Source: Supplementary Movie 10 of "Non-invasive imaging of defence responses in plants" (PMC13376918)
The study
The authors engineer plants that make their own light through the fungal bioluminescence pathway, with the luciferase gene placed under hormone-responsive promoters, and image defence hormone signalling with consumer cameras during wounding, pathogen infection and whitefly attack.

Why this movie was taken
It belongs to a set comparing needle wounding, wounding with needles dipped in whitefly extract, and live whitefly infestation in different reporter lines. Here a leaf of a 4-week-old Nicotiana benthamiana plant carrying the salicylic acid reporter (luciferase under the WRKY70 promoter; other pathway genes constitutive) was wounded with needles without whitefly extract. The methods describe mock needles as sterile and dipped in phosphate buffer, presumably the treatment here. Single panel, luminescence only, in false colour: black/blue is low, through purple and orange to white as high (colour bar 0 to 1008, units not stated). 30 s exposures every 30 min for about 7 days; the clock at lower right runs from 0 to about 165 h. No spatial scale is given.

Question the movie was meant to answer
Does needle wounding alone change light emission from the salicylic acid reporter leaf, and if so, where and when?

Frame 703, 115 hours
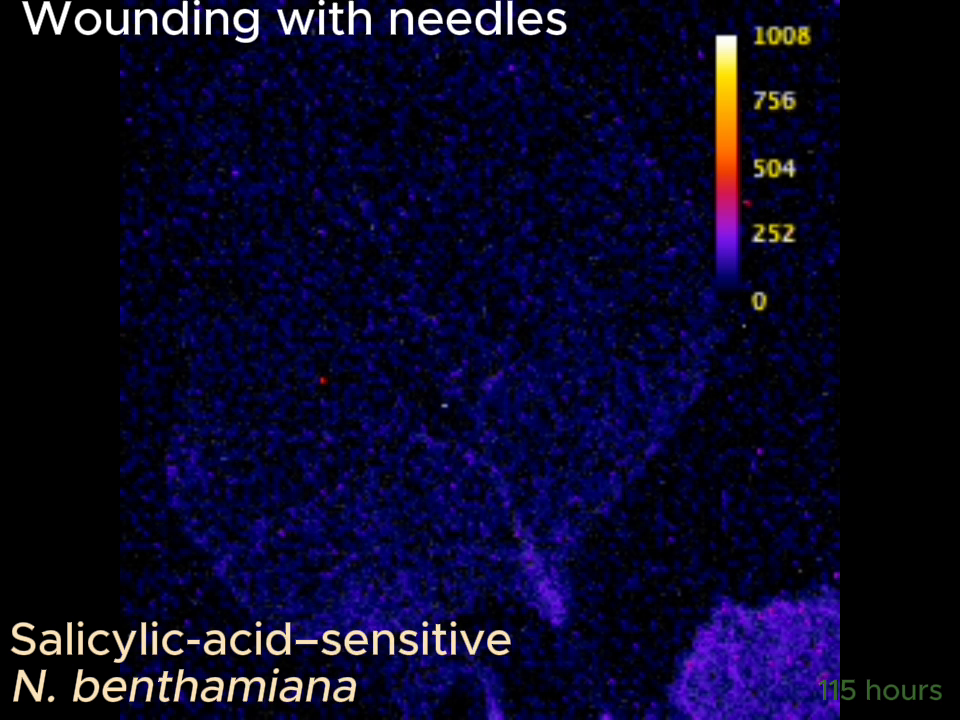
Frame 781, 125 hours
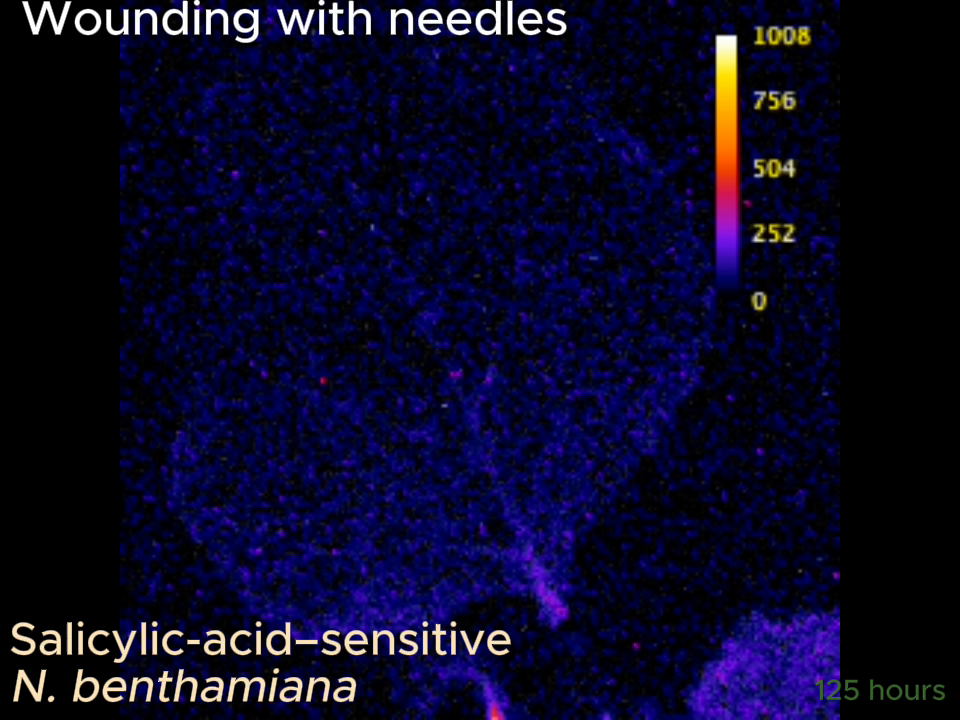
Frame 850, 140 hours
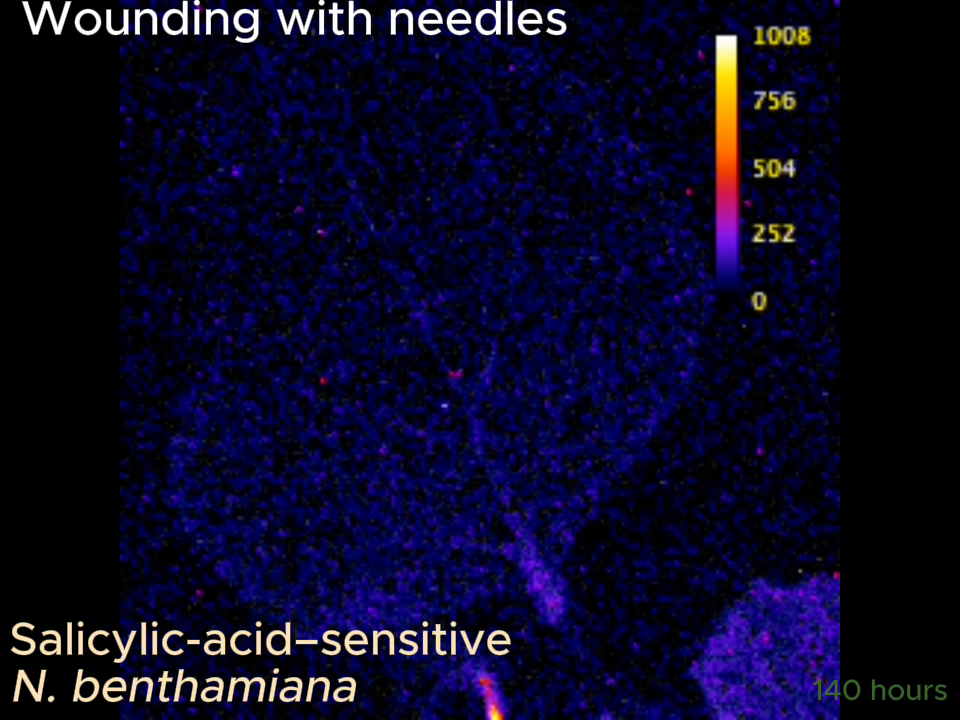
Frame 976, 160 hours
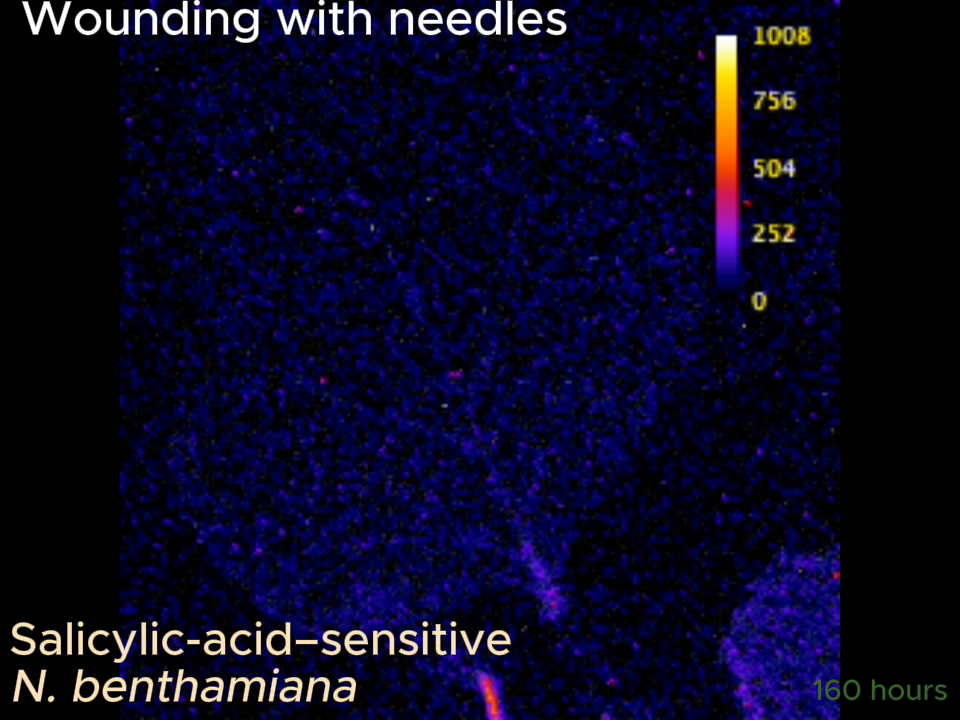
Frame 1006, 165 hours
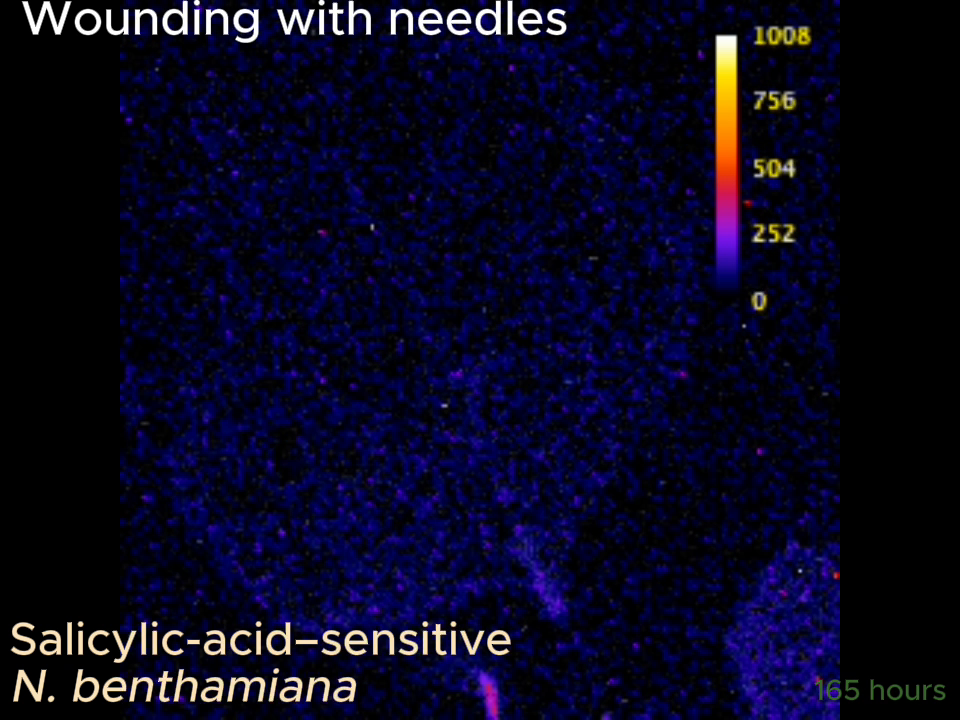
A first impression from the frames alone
Late, strong rise and fall of reporter light in a petiole- or stem-like segment, outside the punctured blade. Seen: a segment that was a faint arch for days gains a bright core by about 120-125 h, reaches the top of the display scale, peaks just after 150 h and falls clearly below mid-scale by 165 h while barely moving. It is the strongest sustained source in the movie. It keeps rising through the dip that the neighbour and midrib base show near 140-150 h, so it has its own cause beyond the shared daily pulse. Inference: WRKY70-driven luciferase could rise in a developing or bolting axis, lignification could bring a burst of caffeic acid, or an unnoticed local stress could act. The background does not predict a five-day delay at a site away from the punctures. The peak is clipped and the tissue identity uncertain.

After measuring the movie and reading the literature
Late glow in one shoot segment, probably ordinary
In one wounded glowing plant, one stem- or petiole-like piece outside the wounded leaf really does brighten strongly on days five to seven and then fades, but an untreated plant of the same line also switches whole petioles and veins on and off over days, so this is most likely ordinary variable shoot glow and nothing ties it to the wound.

What cannot be tested comes first. There are no bright-field frames, hormone or transcript data, or matched unwounded plant, so the organ and cause of this event are unknown. It is one segment in one plant.

The event itself is real. A narrow curved piece below the wounded leaf's base, cut off by the field edge, becomes detectable at 84-96 h, is at half maximum near 132 h, peaks at about 153 h and falls to 37% by 165 h. Light summed across its width rises roughly 26-fold from a near-noise baseline to a clipped peak, while its centre hardly moves and background is flat. From 135 to 150 h it rises while the midrib base falls 31% and the neighbour 44%. So its timing is not just the shared daily pulse. It began earlier than the first reader said, and the core at the edge fades first. It is also not alone: blade, midrib and neighbour all brighten several-fold or more over the week.

The best reading is ordinary. In the whole-plant movie of the same line, without applied treatment, petioles and veins switch on within about 13 h and many fade over the next days (traces). In Movie 11, same line, the stem saturates early, fades, and brightens again near 130 h, though its outline changes at that moment, so uncovered or moved tissue is mixed in. Supp. Figs 19 and 21 show the same tissues as bright.

Several measurements go against me. None of four other seven-day movies repeats the late, stationary, over 20-fold pulse. The late bumps in Movies 4 and 11 fall near 132 h, with the shared pulse. Movie 7 only fades, and Movie 12 does not fall at the end. My automated search recovered the segment but could not separate movement from brightening, so exposure of hidden tissue stays a serious rival. The single constitutive plant's stem declines, which argues only weakly against substrate.

Nothing links the event to wounding. The paper reports bright vasculature in this line but not this pulse; its wounding panel ends at 80 h. By eye, that panel shows the leaf of Movie 7, labelled jasmonate reporter and also in Supp. Fig. 13B, an apparent duplication worth checking.

The nearest paper is the source itself; PMC7164954 describes uneven glow and a bright shoot apex. What remains new is one pulse's size and timing.

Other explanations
1) Already bright tissue moving, turning or being uncovered (about 20%, or a contribution). FOR: brightest core lies on the field edge; leaves hide and reveal bright axis in Movie 12, and the Movie 11 node changes outline exactly when it brightens. AGAINST: centre steady, all heights rise together, smooth over about 60 h. My 60-px neighbourhood test cannot exclude this: it also passed 56 of 69 hits in Movie 4, whose clearest hits lie where the apex visibly travels.
2) Delayed systemic or local salicylic acid/stress response (about 8%). FOR: WRKY70 promoter responds to SA; not otherwise excluded. AGAINST: five-day delay, similar switching in an untreated plant, no hormone measurement; the paper also says other stimuli may activate the reporters.
3) Substrate or metabolism alone, including lignification (about 7%). FOR: authors state dependence on metabolic activity; 35S axis is also very bright. AGAINST, weakly: in the one 35S plant opened the stem falls 0.70 to 0.17 with bumps at 108 and 132 h; it is one plant of different architecture.
4) Focus, gain or repeated-frame artefact (<1%): width-summed flux rises while background is flat and neighbours fall.

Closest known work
Nearest: PMC13376918 (opened, source). Same line; bright petioles, veins and shoot centre during development, and Movie 15 shows them switching on and off untreated. Left as new: only the size and timing of one segment's pulse in one wounded plant.
PMC7164954 (passages opened): stable fungal-pathway N. benthamiana, stronger at root tips and shoot apical meristem, uneven glow attributed possibly to caffeic acid. Differs: younger leaves dimmer, no WRKY70 reporter, no late stem pulse in the passages read.
PMC10927554 (keyword passages opened): improved pathway; nothing matching in those passages.
PMC4284015 and PMC9867431 (not opened, search openings only): WRKY70 in osmotic stress and leaf senescence.
PMC7610436: not available.

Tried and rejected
Focus/display artefact. Drift of the segment as whole cause: unlikely, not excluded. Shared daily pulse as whole cause: midrib peaks about 58, 85, 115 and 133 h, segment 153 h. Travelling front: no order in half-rise. A common end-of-week fall: not universal, Movie 12 stays high.
Automated search for large rise-and-fall blocks: first run missed the segment because my caption mask covered it. Corrected run found it as a positive control (block 708,492: rise about 55-fold over a floored baseline, peak 150 h, then 0.35), but leaf-edge movement also triggered it and the neighbourhood check did not separate movement from brightening, so counts (Movie 7: 0; 11: 21; 12: 191; 4: 56; 15: 65 blocks) are not counts of biological events.
First multi-movie measurement gave no output, rerun as a check. Searches found no published stem pulse.

